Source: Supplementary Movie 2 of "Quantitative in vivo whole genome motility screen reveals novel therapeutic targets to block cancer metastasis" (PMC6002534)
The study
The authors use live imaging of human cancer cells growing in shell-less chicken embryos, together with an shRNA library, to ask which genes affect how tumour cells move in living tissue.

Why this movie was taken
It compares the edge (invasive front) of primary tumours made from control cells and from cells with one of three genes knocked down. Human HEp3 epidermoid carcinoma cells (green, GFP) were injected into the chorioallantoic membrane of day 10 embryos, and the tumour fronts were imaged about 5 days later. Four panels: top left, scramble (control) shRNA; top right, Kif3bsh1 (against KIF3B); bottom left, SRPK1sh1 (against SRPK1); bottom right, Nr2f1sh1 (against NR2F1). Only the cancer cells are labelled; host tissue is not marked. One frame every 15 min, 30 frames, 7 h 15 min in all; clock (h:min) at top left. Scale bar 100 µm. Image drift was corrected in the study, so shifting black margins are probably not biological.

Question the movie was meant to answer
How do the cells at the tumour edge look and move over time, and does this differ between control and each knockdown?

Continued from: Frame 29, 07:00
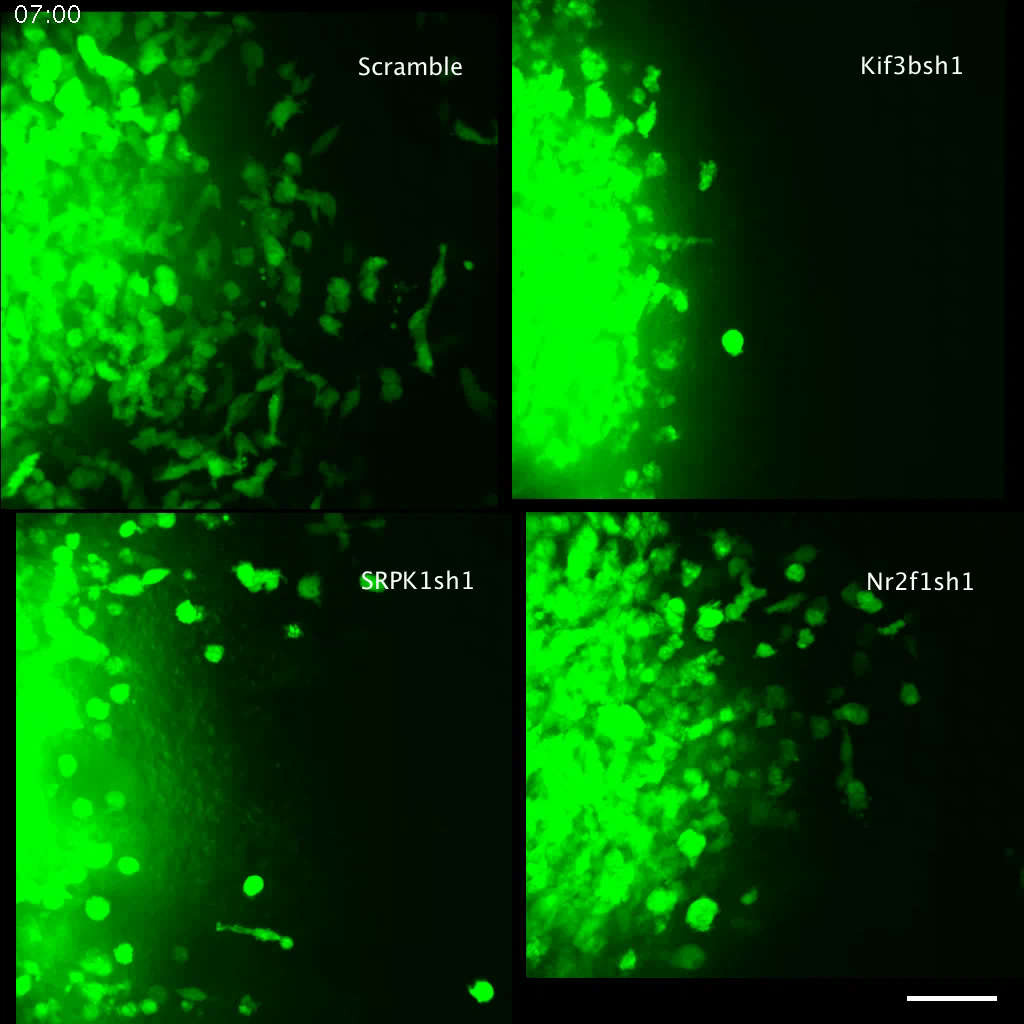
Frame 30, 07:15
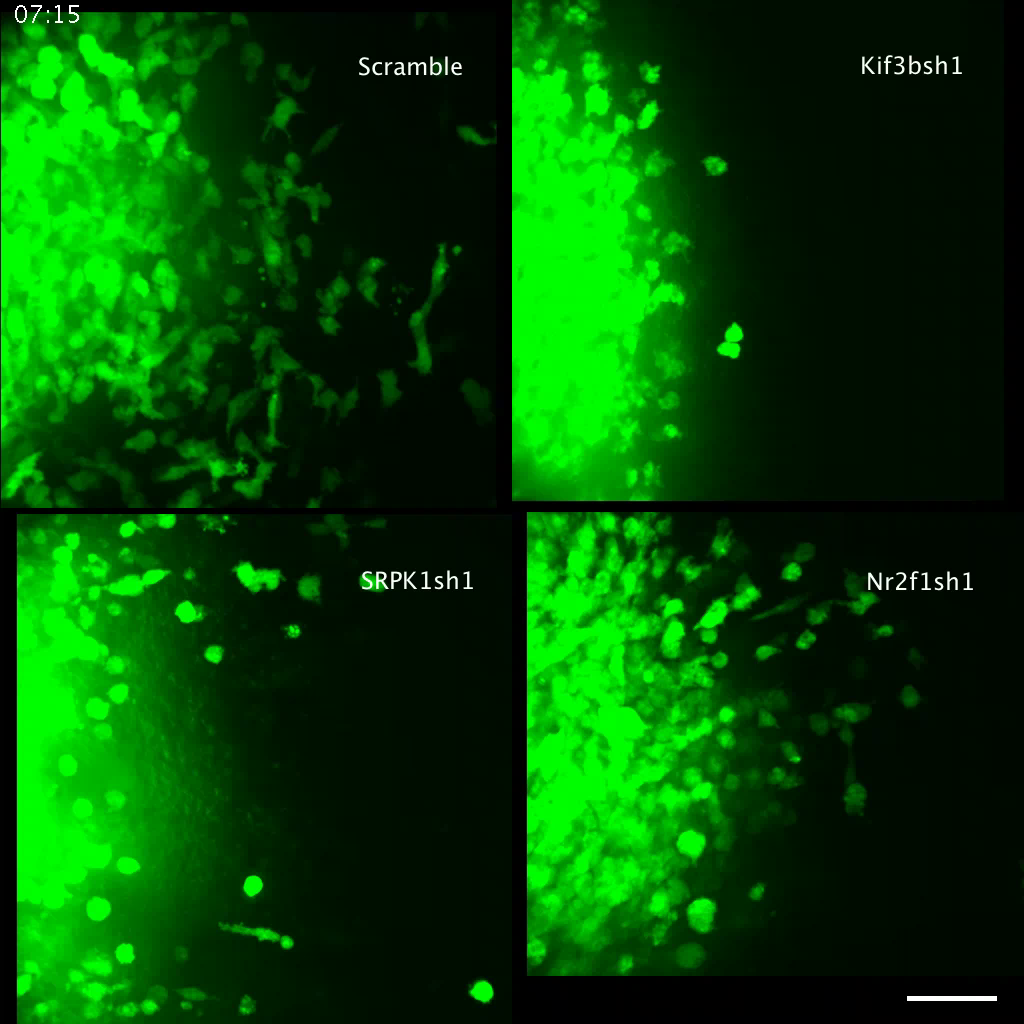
The larger KIF3B-knockdown leader divides: the smooth, round cell of 06:45–07:00 is now two touching daughters of similar size, aligned roughly along the border. Mitotic rounding therefore explains at least the end of its withdrawal, and I should give that cell's lost ground less weight as evidence of poor outward polarity; before it, the cell had gained about 60 µm outward since 00:00. Knockdown did not block its division, although how much KIF3B remains in it is unknown. The detached cell contracts from elongated to compact and spiky. The thin straight process of the border cell disappears after at least 75 min, and a ragged cell body now sits near its base, so it either retracted or the cell followed it a short way.

NR2F1-knockdown cells keep cycling: one forward spindle lengthens from about 40 to 65 µm, another cell sends a thin process toward its neighbour, and a third shortens. The control daughters begin to flatten and the long column beside them persists. SRPK1-knockdown cells stay fixed.

Over the whole movie, control cells kept the broadest invasion zone, several NR2F1-knockdown cells made outward runs of 50–70 µm, KIF3B-knockdown cells rarely detached, and nearly all SRPK1-knockdown cells stayed in place.

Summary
HEp3 carcinoma cells invade the chorioallantoic membrane by extending protrusions, gripping the tissue and contracting. At 00:00, after about five days of growth, control cells already occupied a broad, loose zone, while the knockdown fronts differed. Over 7 h 15 min most shape change was reversible, but some cells did travel.

Control cells cycled between spindle and branched forms and aligned in a strand over 200 µm long at 04:00, which broke in its middle by 04:30. One extended a process about 80 µm long by 05:00, and its body slid outward along it by 05:30. KIF3B-knockdown cells stayed mostly behind a compact border. One leader gained about 60 µm outward by 06:00, then rounded and divided by 07:15; another cell had detached by 06:00. SRPK1-knockdown cells were mostly round and fixed, except one ragged cell that crawled about 55 µm toward the tumour. NR2F1-knockdown cells reshaped continually, and single cells ran 50–70 µm outward (02:00–04:00, 05:00–06:30). Divisions occurred in control (03:15, 07:00), NR2F1 (04:00, two at 06:15) and KIF3B (07:15) tumours. Fragmentation in several panels probably marks apoptosis.

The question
The movie answers the question partly. Control cells have the widest loose front and many elongated, dynamic cells (00:00, 04:00, 07:15). KIF3B-knockdown cells form the most compact front, with few leaders; one leader made steady outward progress from 03:00 to 06:00, so the clearest difference is how few cells leave the border. SRPK1-knockdown cells are scattered, rounded and almost stationary. NR2F1-knockdown cells mix round and elongated forms and are at least as active as controls: after one hour, cell outlines ahead of the mass overlap their earlier positions by about 20%, against 40% in control and 70% in the SRPK1 knockdown. Their difference from control lies more in the smaller invasion zone than in visible motility. One field per condition, only a few cells followed, no rescue, and front differences present from the start mean that causes, typical speeds and impaired invasion cannot be established here.

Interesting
1. One ragged SRPK1-knockdown cell slides across a fixed round neighbour toward the tumour, fastest before 02:00, and holds a long process ahead of it to 07:15. Crawling is therefore not abolished in every cell, perhaps because knockdown is incomplete, and this cell heads inward. I am confident of the behaviour, not the cause. Measuring SRPK1 in single tracked cells, with collagen imaged, would test this.

2. In the outer control zone, about 20 small GFP-filled bodies dwindle to a few by 04:00 and are gone by 06:45, while another cluster persists to 07:15. Between about 03:00 and 04:45, a dim tumour cell overlaps some bodies and seems to carry one away. Tumour neighbours may engulf dying-cell fragments, though overlap in projection or focus could mislead; confidence is low. Label tumour cells in two colours, with a macrophage marker and a caspase reporter.

3. The KIF3B-knockdown leader rounded and divided beyond the border after its outward progress. Division may interrupt migration and help seed outlying cells. The division is fairly certain; its effect is a guess. Track leaders before and after mitosis with a cell-cycle reporter, comparing control and knockdown.

